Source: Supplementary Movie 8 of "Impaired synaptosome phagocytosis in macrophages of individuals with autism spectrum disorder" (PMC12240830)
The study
The authors take blood monocytes from adults with autism spectrum disorder (ASD) and typically developed (TD) adults, differentiate them for 6 days into macrophages with GM-CSF or M-CSF, and test how they take up synaptosomes purified from neurons made from healthy-control human iPS cells.

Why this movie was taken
It is one of a set of eight covering both macrophage types from one TD and one ASD donor, each in phase contrast and in fluorescence. This one shows M-CSF macrophages from donor ASD21, in the Texas Red filter only (printed label TxsR), shown in grey; the cells themselves carry no label. The synaptosomes are labelled with pHrodo Red, a dye that binds proteins and fluoresces more strongly in acidic surroundings such as phagolysosomes. Single panel, 20x objective, live imaging at 37 °C. Filming starts immediately after the synaptosomes are added; one frame every 9 min for 90 min (11 frames). A 10 µm scale bar is printed at lower left.

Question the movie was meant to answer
Does the pHrodo signal change over 90 min in these macrophages, and if so, when, where and how much?

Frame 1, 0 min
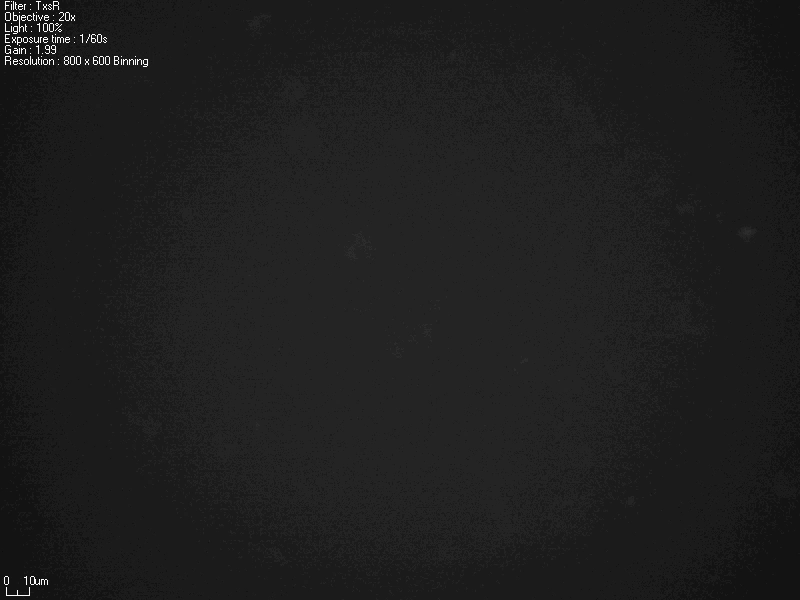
M-CSF drives blood monocytes over six days into macrophages that are, in other work, strongly phagocytic and well equipped with scavenger and opsonin receptors. Here they meet synaptosomes, pinched-off nerve terminals from human iPS-cell neurons, offered as a stand-in for synapses that microglia prune in the brain. Normally a macrophage binds such a particle, wraps it in actin-driven membrane and seals it into a phagosome. The phagosome then acidifies as V-ATPase pumps in protons and it fuses with endosomes and lysosomes, falling from near neutral to about pH 5 within tens of minutes. pHrodo Red on the synaptosome proteins brightens along that path, so the signal reports cargo delivered to acid rather than binding alone. The experiment asks how quickly and how strongly donor ASD21's cells do this.

At 0 min almost no synaptosome material is in a strongly acidic compartment: the field is near background, with only a few dim, scattered patches, the clearest roughly cell-sized or smaller. These could be clumped synaptosomes glowing weakly at neutral pH, macrophage autofluorescence, or the first cargo taken up; one frame cannot separate them. The unlabelled macrophages themselves are invisible, so their number and positions are unknown, and this dim state is the baseline for any later rise.

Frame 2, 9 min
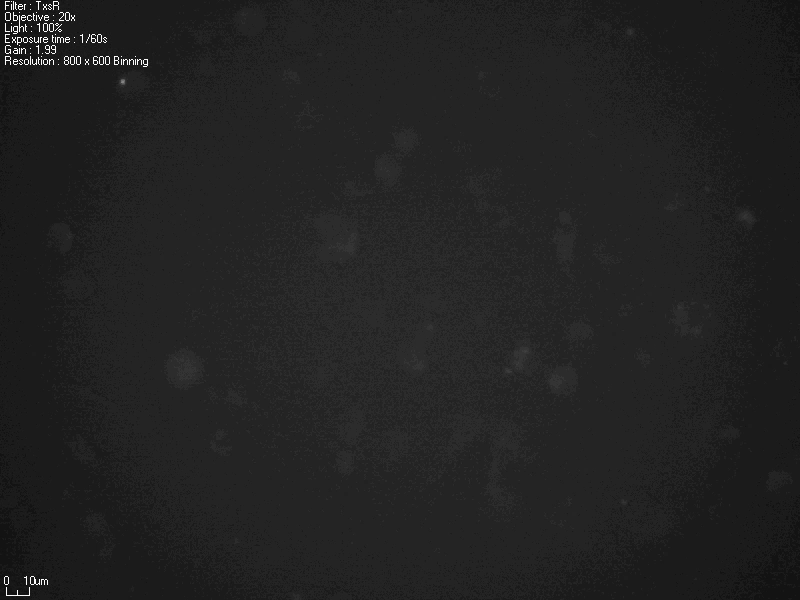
The macrophages have probably begun capturing synaptosomes and moving the first of them into acidifying compartments. Where the field was almost blank, there are now a couple of dozen faint patches, many round and roughly 10-17 µm across, the size expected of macrophages, and many lie where the paired phase-contrast movie shows cells. A few sites already faintly visible at 0 min persist and are now clearer, which fits labelled material building up on or in cells that stay put.

Most of the glow is weak and diffuse. It could come from many small early phagosomes only slightly below neutral pH and blurred together at 20x, or from synaptosomes coating the cell surface. A few patches contain brighter grains, better candidates for cargo in acidifying phagosomes. One small, much brighter point sits at the edge of a macrophage at upper left, and could be an acidified phagosome or a synaptosome clump. Autofluorescence alone is unlikely, because cells already in place at 0 min had almost no glow then. Settling or a focus change may still contribute, since the surrounding background also rises slightly and the phase image is a little less sharp at 0 min, so uptake is likely but not proven.

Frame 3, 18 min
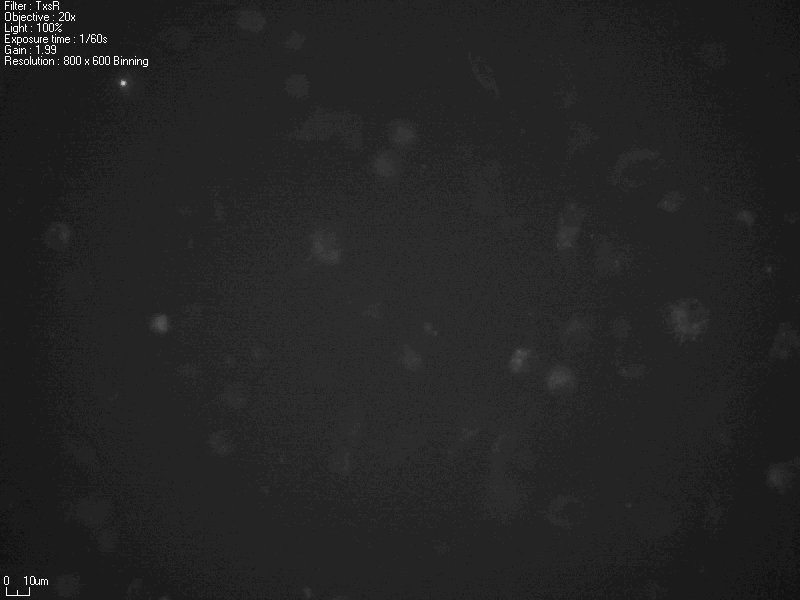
The macrophages are probably now concentrating captured synaptosomes into acidifying compartments, slowly and unevenly from cell to cell. The clearest case is the large cell toward the right edge, where a few separate grains at 9 min have become a granular ring about 17 µm across with a darker middle. Phagosomes clustered around an unlabelled nucleus would look like this, as would synaptosomes stuck around the cell's edge. Several other cells show crescents around a dark area, so the pHrodo signal is not spread evenly through them.

Most cells remain dim, so cargo is probably still scarce or only mildly acidic. The bright point at the edge of the upper-left macrophage has intensified in place, but could still be a clump on the surface.

The broad round glow at left is gone, and a smaller, brighter spot lies about 20 µm away. A macrophage shrinking is not the likely cause: phase contrast shows the cells under the old glow still in place, and a new granular body about 8 µm across where the bright spot is. The glow was probably this body, perhaps a synaptosome clump, debris or a small cell, floating out of focus before it landed.

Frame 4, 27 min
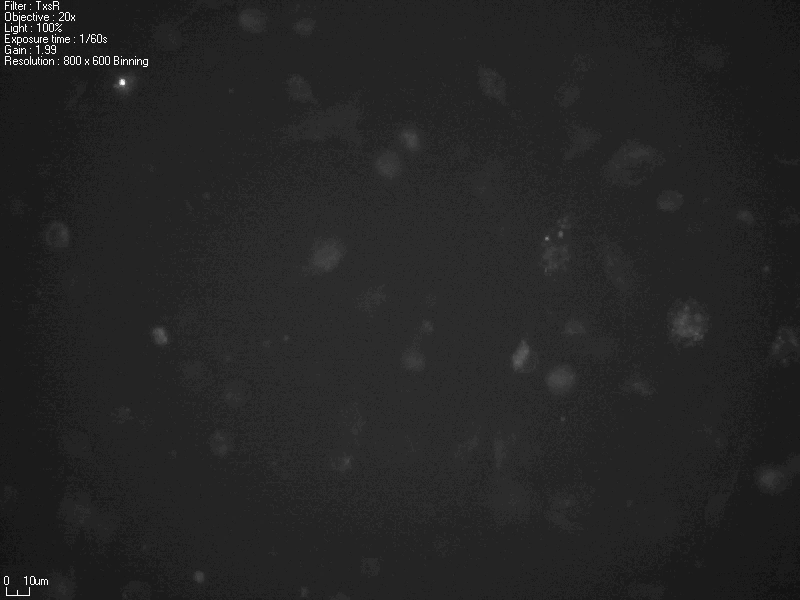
Some macrophages now appear to hold synaptosome cargo in separate acidifying compartments, as expected if individual phagosomes are maturing at their own pace. In the large cell toward the right edge, the granular ring has filled in with brighter grains of about 1-3 µm, now also lying across its formerly dark middle. That weakens the case for material stuck only around the edge, and for the dark area simply being a nucleus, though phagosomes above a nucleus would look similar. Up and to the left of it, a smooth, dim patch has given way to a cluster of grains with two bright points beside it; these could be more acidic phagosomes or dense clumps at the surface.

Uptake or acidification remains uneven: a nearby round cell still glows smoothly, while its neighbour has a brighter, wedge-shaped concentration of signal. Several cells have shifted by a few micrometres, so they are probably motile. Sharper focus may account for some of the new grain, but not obviously for differences between neighbours.

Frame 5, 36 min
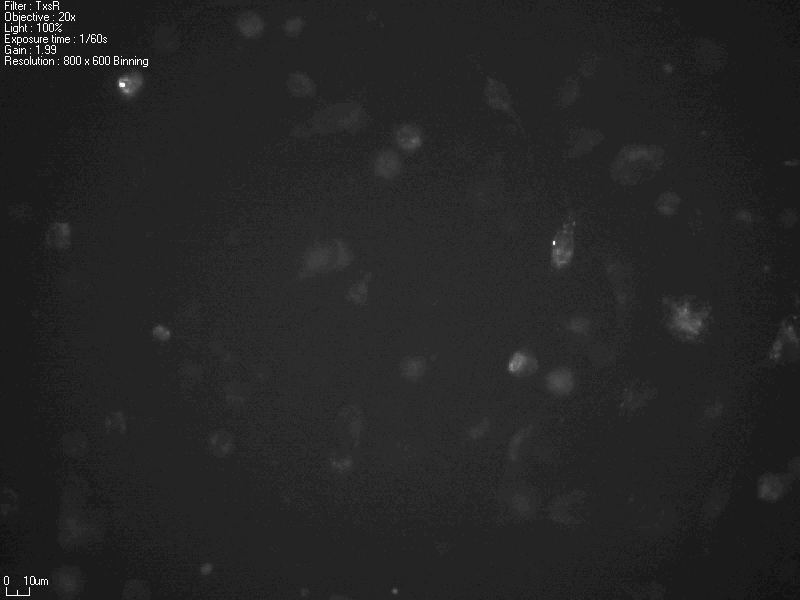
The macrophages that already held cargo are probably acidifying it further and gathering it, while many neighbours lag. The loose cluster of grains noted at 27 min is now a compact, elongated cell about 10 by 20 µm, brighter at its lower end, with a trail of grains above and one intense point at its edge. The wedge-bearing cell now shows bright grains packed to one side of a dimmer body, as expected if phagosomes travel along microtubules toward a juxtanuclear lysosomal region, though the nucleus is not visible. In the large cell toward the right edge, signal is densest centrally and the outline has turned ragged, perhaps from ruffling or spreading.

The bright point at upper left now lies within a grainy, cell-sized glow. Phase contrast shows a macrophage there since 0 min, so this cell probably caught one clump at its edge first and is now acidifying more cargo across its body. The smooth round cell rises only about a fifth, while the wedge-bearing cell gains about 70% and the upper-left cell nearly doubles, so the increase is not a uniform focus or illumination effect. Shape changes elsewhere support motility.

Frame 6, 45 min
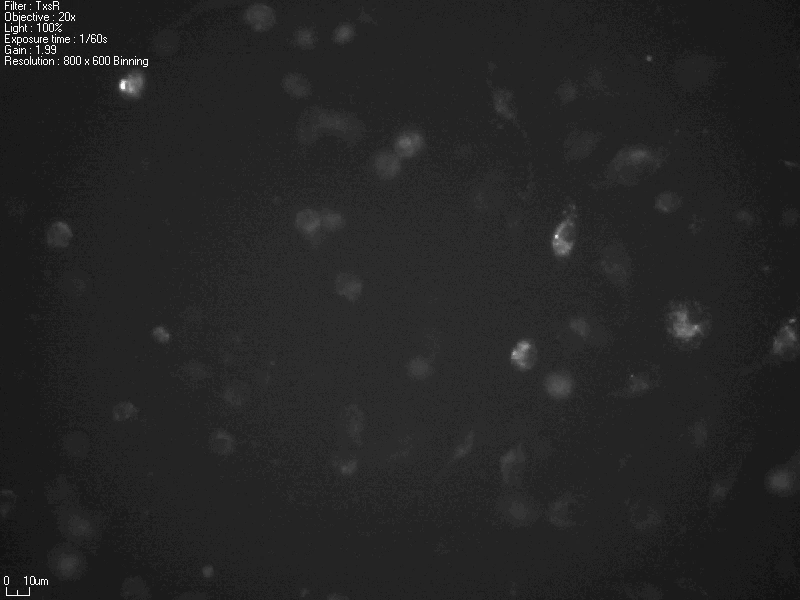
The macrophages already carrying cargo are probably still acidifying it and packing it beside the nucleus. In the elongated cell, signal that filled most of the body now surrounds a smooth dark oval of roughly 6 by 9 µm, with the brightest material at the lower pole. The oval fits an unlabelled nucleus with phagolysosomes crowded against it, although a large vacuole would look similar. The intense point at this cell's edge is still bright and now sits within the bright rim, so it may be cargo joining the internal pool.

The wedge-bearing cell has brightened by about a third into several merged clumps, still on one side, and the large cell toward the right edge has gathered its grains into a dense curved band with sparser ones around it. Phagosome clustering or fusion could explain both.

The smooth round cell has also brightened, by about a quarter, without showing grains. It is probably loading slowly rather than not at all. In phase contrast it is a tall, refractile, rounded cell, so its depth may blur individual phagosomes. Left of centre, the broad dim patch resolves into two macrophages in contact, which have moved about 15 µm together and also brightened.

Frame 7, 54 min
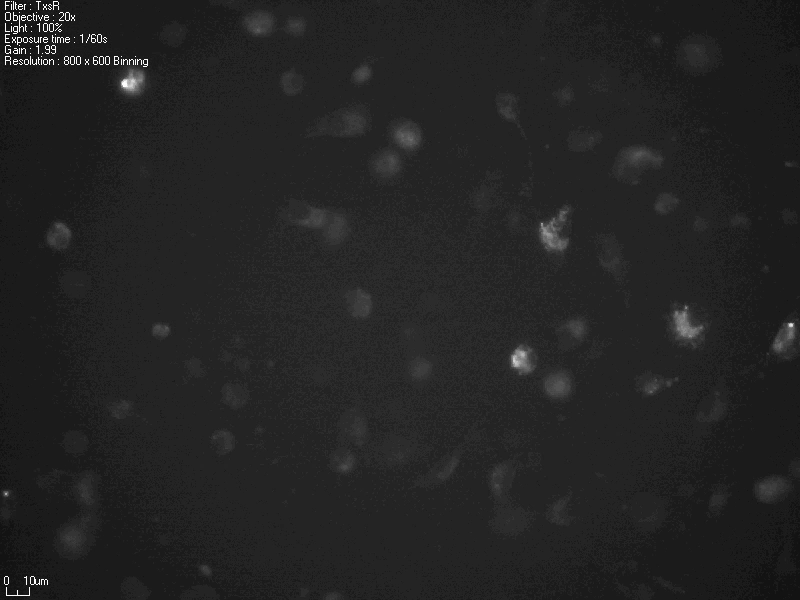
The most heavily loaded macrophages are probably concentrating acidified synaptosome cargo into a juxtanuclear lysosomal pool. In the large cell toward the right edge, the curved band has become a brighter, sharper crescent, with fewer grains around it. The elongated cell's signal has opened from a rim around a dark oval into a grainy crescent. Two cells now cup a dark area in this way, which favours phagolysosomes gathered beside a nucleus, though a vacuole remains possible. The elongated cell's intense point is weaker, but a spot remains at its outer edge, so its merging with the internal pool is unproven.

More cargo is also becoming visible elsewhere: the cell at the right edge has gained an intense point at its tip, and a dim cell below the large one now contains grains and a short beaded extension, perhaps cargo in a process or particles attached outside.

The smooth round cell has gained about another 30%, still without clear grains, so it keeps loading but falls further behind the wedge-bearing cell, which gained about half. Several dim cells have acquired tapered tails, supporting migration and showing that their earlier rounding was reversible.

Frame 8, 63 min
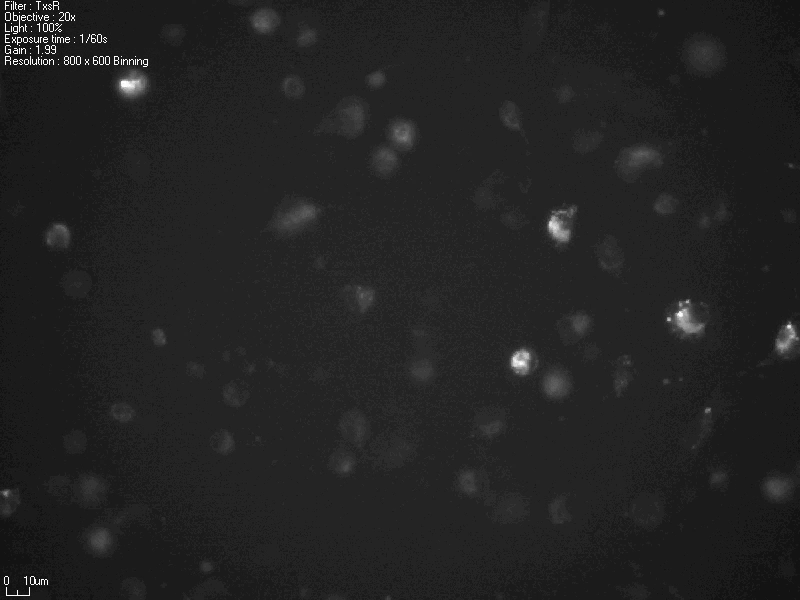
The loaded macrophages are probably still acidifying their pooled synaptosome cargo while more arrives from the cell edge. In the large cell toward the right edge, the crescent is brighter and smoother, and several intense points now lie outside it, near the cell margin; these could be newly acidifying phagosomes or clumps still bound at the surface. A faint rim closes around the dark area, placing it inside the cell, as expected for a nucleus, though a vacuole is not excluded.

The elongated and wedge-bearing cells have brightened into denser masses, and the right-edge cell now has grains around a darker centre. A dim, drawn-out cell farther below has gained an intense point at its upper end, so cargo is still being picked up. The smooth round cell gains only about a tenth while the wedge-bearing cell gains about 40%, so loading is still uneven.

The dim granular cell below the large one has moved about 13 µm away, leaving two points where its beaded extension lay. That favours particles attached outside, or material left by a retracting process, over cargo held in the cell.

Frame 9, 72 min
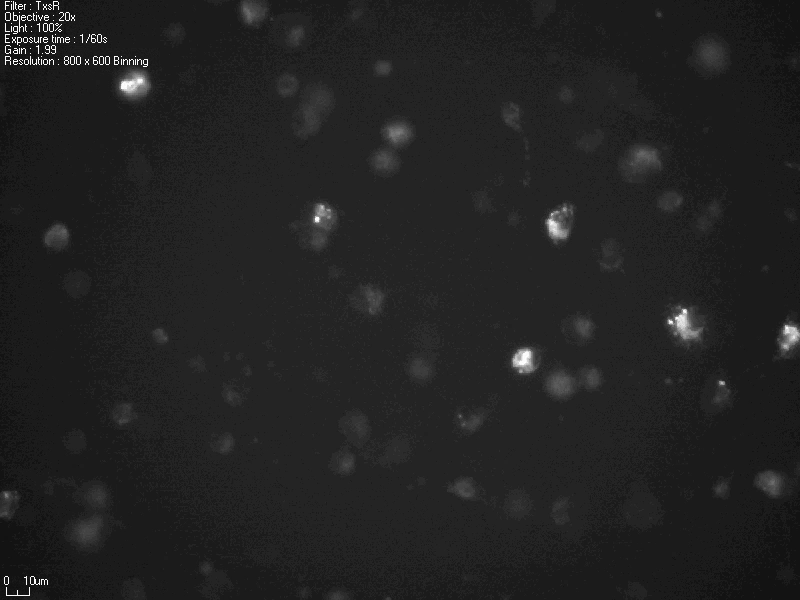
Another macrophage has probably joined the loaded group, so cargo delivery to acid is still starting in some cells after an hour. Left of centre, one of the two macrophages in contact now shows as a rounder body about 11 µm across, holding several grains and one intense point; the dim lobe beside it is probably its partner, which phase contrast shows pressed against it. Signal from the pair has roughly doubled in 9 min, far faster than in most cells, as if a clump had been engulfed or grains previously blurred had come into focus.

The wedge-bearing and right-edge cells have brightened and filled further, consistent with continued acidification or phagosome fusion. The large cell's crescent has become brighter and ragged, with grains along its margin, but still cups the same dimmer side, so its pool keeps its position while its contents rearrange.

The two points left nearby have stayed put, supporting material outside cells. An upper cell still carries the thin process it has had since about 36 min, and its signal there is now a beaded thread of over 20 µm, perhaps small cargo along the process. The smooth round cell gains less than a tenth.

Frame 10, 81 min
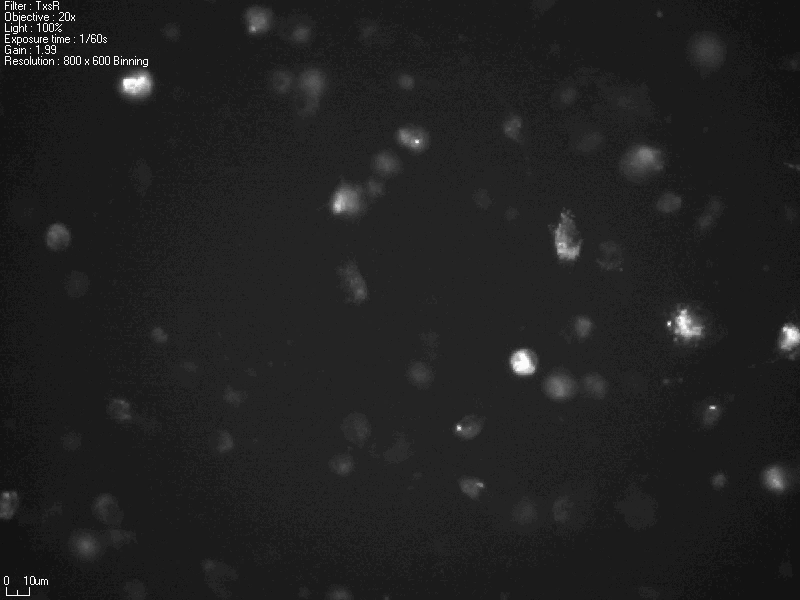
Macrophages are still probably bringing new synaptosome cargo to acid at 81 min, while those loaded earlier diverge. A smooth, moderately bright cell above centre now holds one intense point, and two dim cells below centre show one each, one of them from small points already present at 72 min. These could be newly acidified phagosomes, though clumps at the surface or a focus shift would look similar. The large cell near the upper right, long a faint crescent, has brightened by about half.

The wedge-bearing cell's clumps have merged into a nearly continuous bright mass, consistent with continuing acidification, crowding or fusion, though much of it is now saturated. The elongated cell has instead stretched to about 20 µm, its signal spreading into a granular crescent with a lower peak; its total is unchanged, so cargo was redistributed rather than lost or neutralised. The loaded cell left of centre has moved about 11 µm, its grains blurred, perhaps by rounding up out of focus, while the pair's total signal still rises.

The upper cell's thread has shortened as the cell shifted about 6 µm toward it, which fits a leading process that the cell moves along. The smooth round cell has gained about a fifth.

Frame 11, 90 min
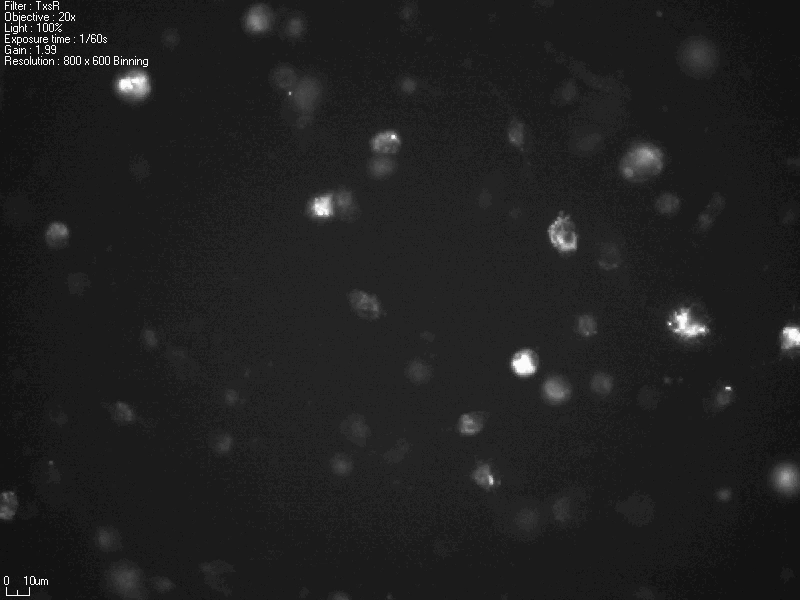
The macrophages are still loading and rearranging acidified synaptosome cargo at 90 min, with no sign of a plateau across the field. The loaded cell left of centre has moved about 9 µm and its grains are sharp and bright again, so its blur at 81 min was probably rounding or focus, not lost cargo. The cell above centre has also moved about 11 µm, keeping its intense point and now showing several grains, which favours cargo held in or on that cell over a loose clump. The large cell near the upper right has gained about another 60%.

The elongated cell has shortened slightly, its signal closing again around a dark oval, as expected if phagolysosomes regroup beside a nucleus. The large cell's mass has merged further and brightened by about a fifth. The wedge-bearing cell has barely changed, but it is largely saturated, so whether its cargo has levelled off is unknown.

Overall, pHrodo signal rises from near background, with clear grains from about 18-27 min. The seven brightest sites hold about half of it. The smooth round cell has risen about fivefold since 9 min and now shows a brighter lower crescent, so it is a slow loader rather than a non-responder.

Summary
Macrophages bind synaptosomes, enclose them in phagosomes and acidify these as they mature, so pHrodo Red brightens as cargo reaches acid. At 0 min the field was near background, although the paired phase-contrast movie shows the macrophages already in place. By 9 min, faint cell-sized glows appeared, perhaps early or surface-bound cargo or partly a focus change; autofluorescence alone is unlikely. Grains emerged in a few cells at 18-27 min, consistent with separate maturing phagosomes. From 36 to 63 min these cells brightened, and their signal gathered into one-sided masses or crescents around dark areas, probably phagolysosomes crowding beside nuclei. Loading was staggered: one of a pair of cells left of centre became bright by 72 min, and cells above and below centre and near the upper right brightened or gained intense points at 81-90 min. The wedge-bearing cell reached saturation, while the elongated cell's pool spread and regrouped without losing signal. Many cells moved and changed shape. By 90 min roughly six cells were very bright and several others grainy, while most visible cells remained dim but brighter than at the start.

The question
The pHrodo signal does rise, and is still rising at 90 min. Weak glow appears by 9 min, clear grains by 18-27 min, and strong cell-confined signal from 36-45 min, still spreading to new cells at 72-90 min. Signal above local background grows in every interval, about sixfold from 27 to 90 min, with the largest step at the end; printed exposure and gain are identical throughout. About half of the final signal lies in the seven brightest sites. How much is a lower bound, because the brightest cells saturate from about 72 min and the image is compressed. Without an uptake or acidification block, internal cargo cannot be fully separated from surface clumps. At the same printed settings, this donor's GM-CSF macrophages ended about sevenfold lower and donor TD19's M-CSF macrophages about 1.8-fold higher, but these are single fields not corrected for cell number, so they cannot compare ASD with TD.

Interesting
1. Neighbouring macrophages load very unequally: the wedge-bearing cell and the smooth round cell beside it had the same signal at 9 min, yet by 90 min the first had risen at least 17-fold and the second about fivefold. This could reflect receptor levels, maturation state, viability or chance contact. The difference is clear, its cause unknown. Test with viability and receptor staining after tracking, plus a pH-insensitive synaptosome label to separate poor uptake from poor acidification.

2. Acid cargo repeatedly forms crescents around dark areas, then reorganises, as in the elongated cell at 45, 81 and 90 min. Phagolysosomes may be drawn to a juxtanuclear pool that shifts as the cell changes shape; in other macrophages, 3 µm phagosomes travel persistently to the nucleus while 1 µm ones often leave it again (PMC5719076). I am moderately confident. Test with nuclear and LAMP1 labels, confocal imaging, and nocodazole or dynein inhibition.

3. Several early-loaded cells (upper-left, wedge-bearing, large) stayed within a few micrometres, whereas some dim cells moved over 10 µm. Heavy loading might slow migration, or stationary cells might collect more settling cargo. Confidence is low, since the weakly loaded smooth round cell also stayed put and the brightly loaded cell left of centre moved 9-11 µm per frame. Test by tracking all cells in the paired phase movie against pHrodo intensity, and by varying synaptosome dose.

